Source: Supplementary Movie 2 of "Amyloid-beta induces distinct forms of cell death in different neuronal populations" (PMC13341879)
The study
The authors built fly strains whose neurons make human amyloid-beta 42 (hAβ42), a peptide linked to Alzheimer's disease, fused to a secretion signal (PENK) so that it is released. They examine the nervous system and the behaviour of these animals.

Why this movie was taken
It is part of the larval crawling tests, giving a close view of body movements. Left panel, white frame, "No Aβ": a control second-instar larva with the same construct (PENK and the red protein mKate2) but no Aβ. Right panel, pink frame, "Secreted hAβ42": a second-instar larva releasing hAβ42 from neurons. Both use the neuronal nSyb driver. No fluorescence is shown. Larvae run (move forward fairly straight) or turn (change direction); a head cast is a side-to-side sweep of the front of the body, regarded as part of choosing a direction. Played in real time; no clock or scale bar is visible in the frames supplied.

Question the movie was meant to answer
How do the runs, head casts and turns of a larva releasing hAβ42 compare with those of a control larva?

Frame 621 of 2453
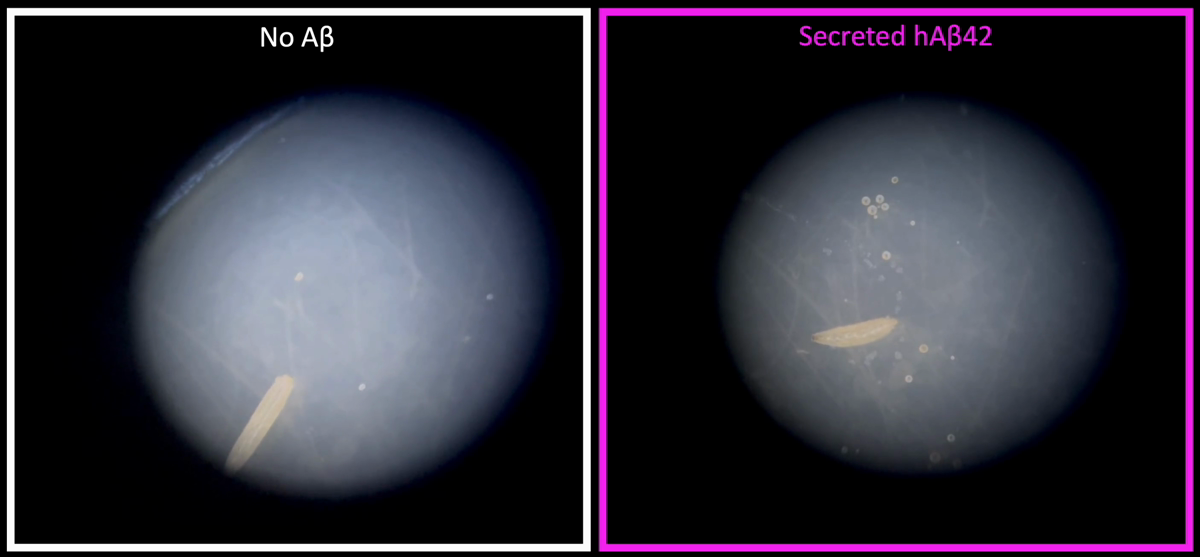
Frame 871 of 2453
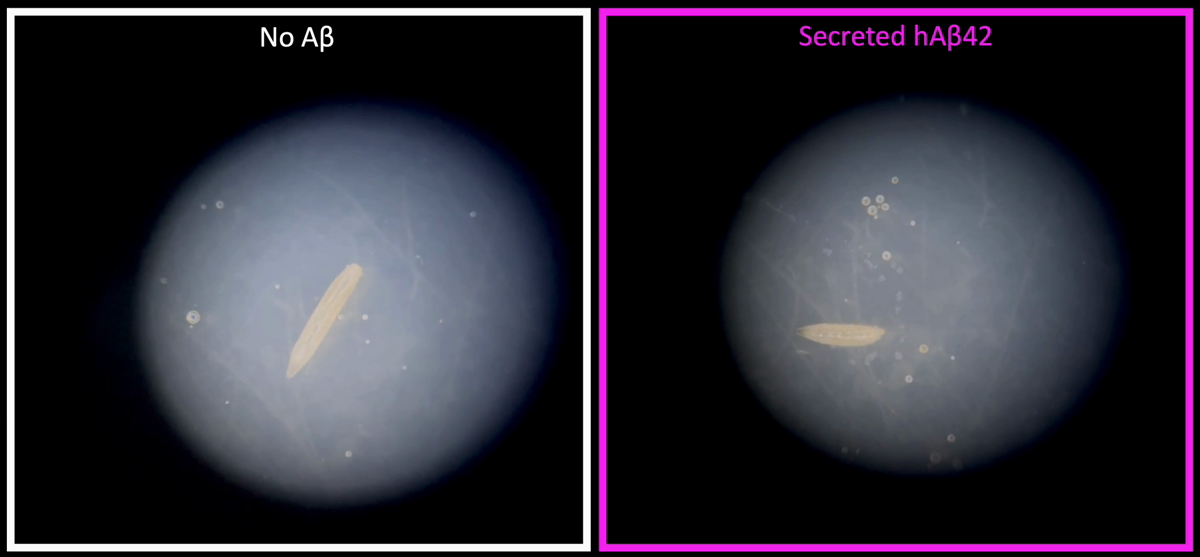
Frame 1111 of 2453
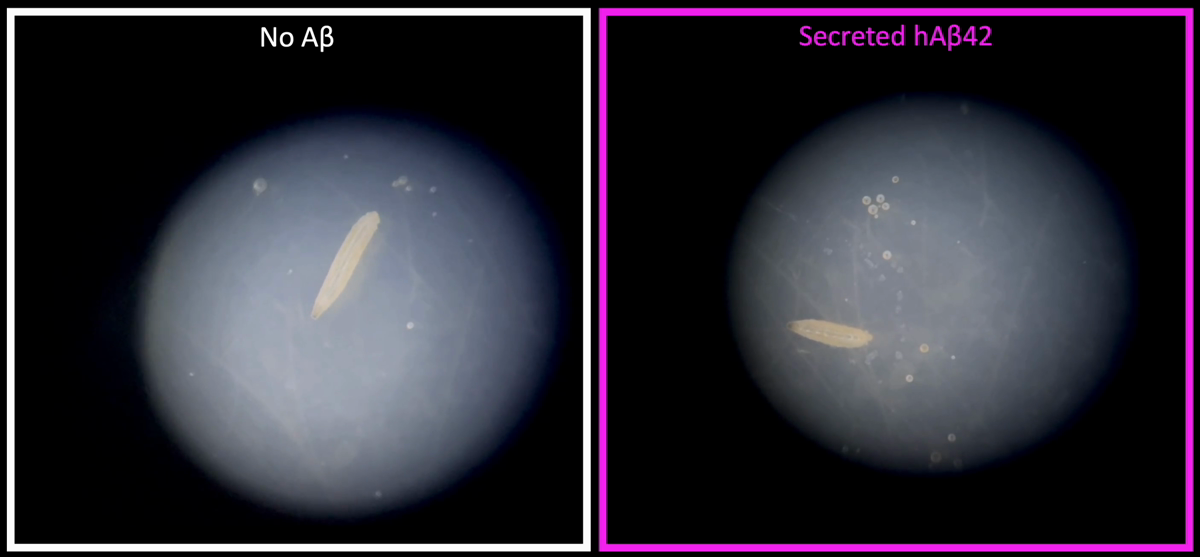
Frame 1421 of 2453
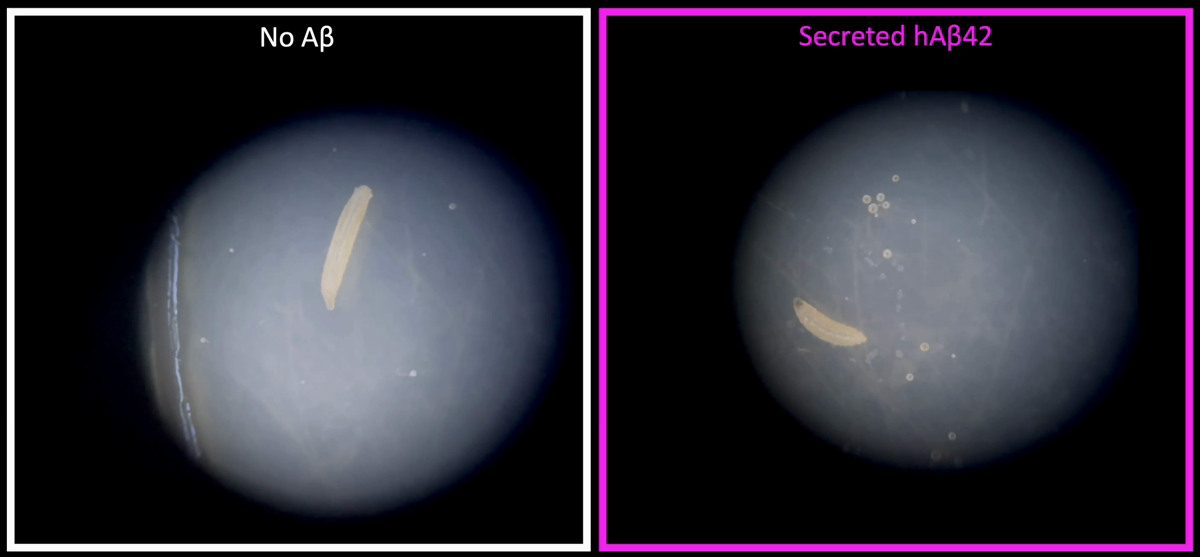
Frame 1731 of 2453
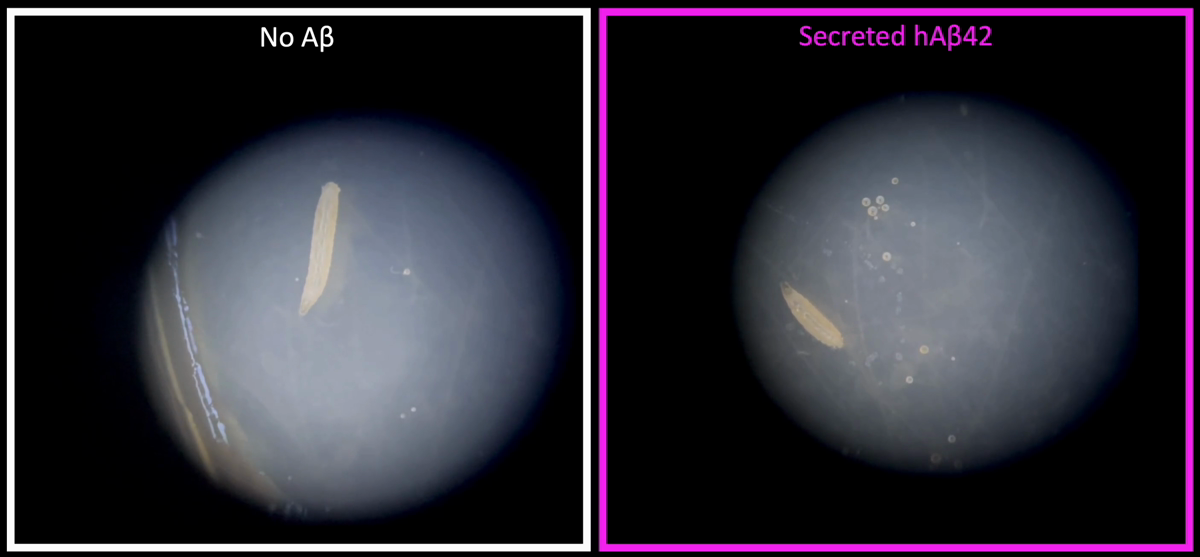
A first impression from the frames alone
The step cycle is stretched almost in proportion, resembling weakened stretch feedback. Seen: tail pull, tail-to-head travel and wave interval lengthen by about 2.5-3.5 fold together, while tail-to-head order survives and each step still gains about 70 percent of the control's fraction of body length. Established: silencing larval body-wall proprioceptors markedly slows peristaltic waves and prolongs segmental contraction, and isolated nerve cords without sensory input run slow waves. Inference: released hAβ42 might impair proprioceptive drive, or the premotor neurons that end each segment's burst, rather than wave initiation. nSyb reaches sensory neurons as well as central ones. The notes list slow circuits or slow muscle output but do not consider lost feedback.

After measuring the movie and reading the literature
Amyloid larva crawls with slow, near-full-size steps
In this movie the one larva releasing human amyloid takes steps of about the control's size for its body, but each step cycle lasts about 3.6 times longer and every part of it is slow; nothing in the movie says which nerve cells or muscles cause this.

A fly larva crawls by pulling its tail forward and passing a contraction to its head. I asked whether the larva releasing hAβ42 runs this cycle slowly as a whole, and whether that implicates stretch feedback. The second question cannot be tested here: no recording isolates a cell type, no second larva is filmed at step resolution, and no clock is visible.

The slowing is plain. In the hAβ42 larva 9 of 9 intervals between tail pulls are 175-245 frames, against a control median of 65, and 10 of 10 pulls are wider than any of 33 control pulls. The wave from tail to head is also slow, less certainly: 95, 105 or 135 frames according to method, against 40, with 5 of 8 or 6 of 9 single waves clear. Delay to mid-body is stretched only 2.1 fold. The gap between waves is stretched most, 4-5.6 fold, so 'almost in proportion' is too strong. Steps are 0.185 versus 0.19 body length by tail edge or 78% of control by flow, rather than clearly 70%. Against a fully normal contraction, the body's length change is 11% instead of 18%.

Why it is slow stays open. Silencing body-wall sensory neurons lengthens waves from 1.23 to 4.62 s, a similar factor. But isolated cords keep phase delays while ten times slower, and phase lags are near-constant over wave speeds, so ordered slowing is expected from many causes. Weak motor output also remains possible. Healthy slow larvae mainly lengthen the gap, although their wave duration also falls with speed; the stretched wave here suggests more than reluctance to move, without showing it.

Two cautions remain. Unequal playback of two separate recordings would mimic much of this; the legend says real time and the stretch is uneven, but it is not excluded. The pair is also extreme: 4.1 times slower per body length, against 1.7 times in Fig. 2D and roughly 1.7-1.9 in Movie 1. A 3.6-fold cycle is therefore unlikely to be typical.

The source paper reports lower speed and more head casts and turns; I found no wave or step timing. I did not open the images of Fig. S2, Fig. 4 or Fig. 1. Nearest papers opened are PMC3247229 and PMC12184177. What is left is a modest lead from one larva: measure wave and gap separately in many.

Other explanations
1. Weakened proprioceptive feedback, or premotor burst-ending neurons (first reader), about 0.15. For: silencing class I md and bd neurons lengthened waves 1.23 to 4.62 s, similar factor; nSyb is pan-neuronal (established). Absent feedback is also one published reason isolated cords are slow. Against: pattern not specific; nothing about proprioceptors in the paper. Untested.
2. Unequal playback of two separate recordings, about 0.15. For: would slow everything; the speed gap exceeds the paper's averages. Against: legend says real time; stretch is not uniform (2.1-5.6 fold by part), though the animals could differ besides. Sampling every 5th frame cannot exclude it.
3. Weak motor output or muscle, about 0.15. For: smaller length excursion, 11% versus 18%, slow pulls, a backslip. Against: tail-edge steps near normal. Longer, overlapping wave phases could also reduce the excursion (inference).
4. Smaller, delayed or cooler larva (part of the favoured generic slowing). Zoom unknown; midline 79 versus 113 px in fields of about 340 versus 370 px; Movie 1 lengths 26 versus 30 px. Temperature and substrate of Movie 2 not found.
5. Turning and head casts alone: unlikely, since straight stretches are slow too.

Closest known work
Nearest: PMC3247229 (opened), silencing sensory feedback neurons lengthens waves 1.23 to 4.62 s; same sign and scale, targeted silencing, no amyloid. PMC12184177 (opened): polyglutamine in class IV da neurons gives slower crawling and more turns; no wave timing, no amyloid. PMC10409504 (opened): healthy speed varies mainly by interwave gap. PMC4637366 (opened), PMC4559423 (opened), PMC3616270 (opened): phase relations under slow waves. Hughes & Thomas (PMC1978164) could not be read. Left as new: only that slowing under secreted Aβ42, in one larva, includes a slower wave with near-normal relative step.

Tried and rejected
Gradient and whole-image registration of the control failed during dish pans; replaced by spots. Per-wave peak times within a fixed window failed often, in the control too (14 of 25 control and 5 of 8 hAβ42 head lags plausible), so averages and next-peak delays are also given. Tail 10-90% durations (29 versus 96) discarded because windows were scaled 3 fold. The edge-step windows were also scaled 3 fold and omit two hAβ42 pulls (1204 beside the backslip, 2369), so step size rests on both edge and flow. Movie 1 cannot resolve steps (20 min in 1799 frames, every third kept). If 60 fps (inference from Movie 1), cycles last about 1.1 and 3.9 s.

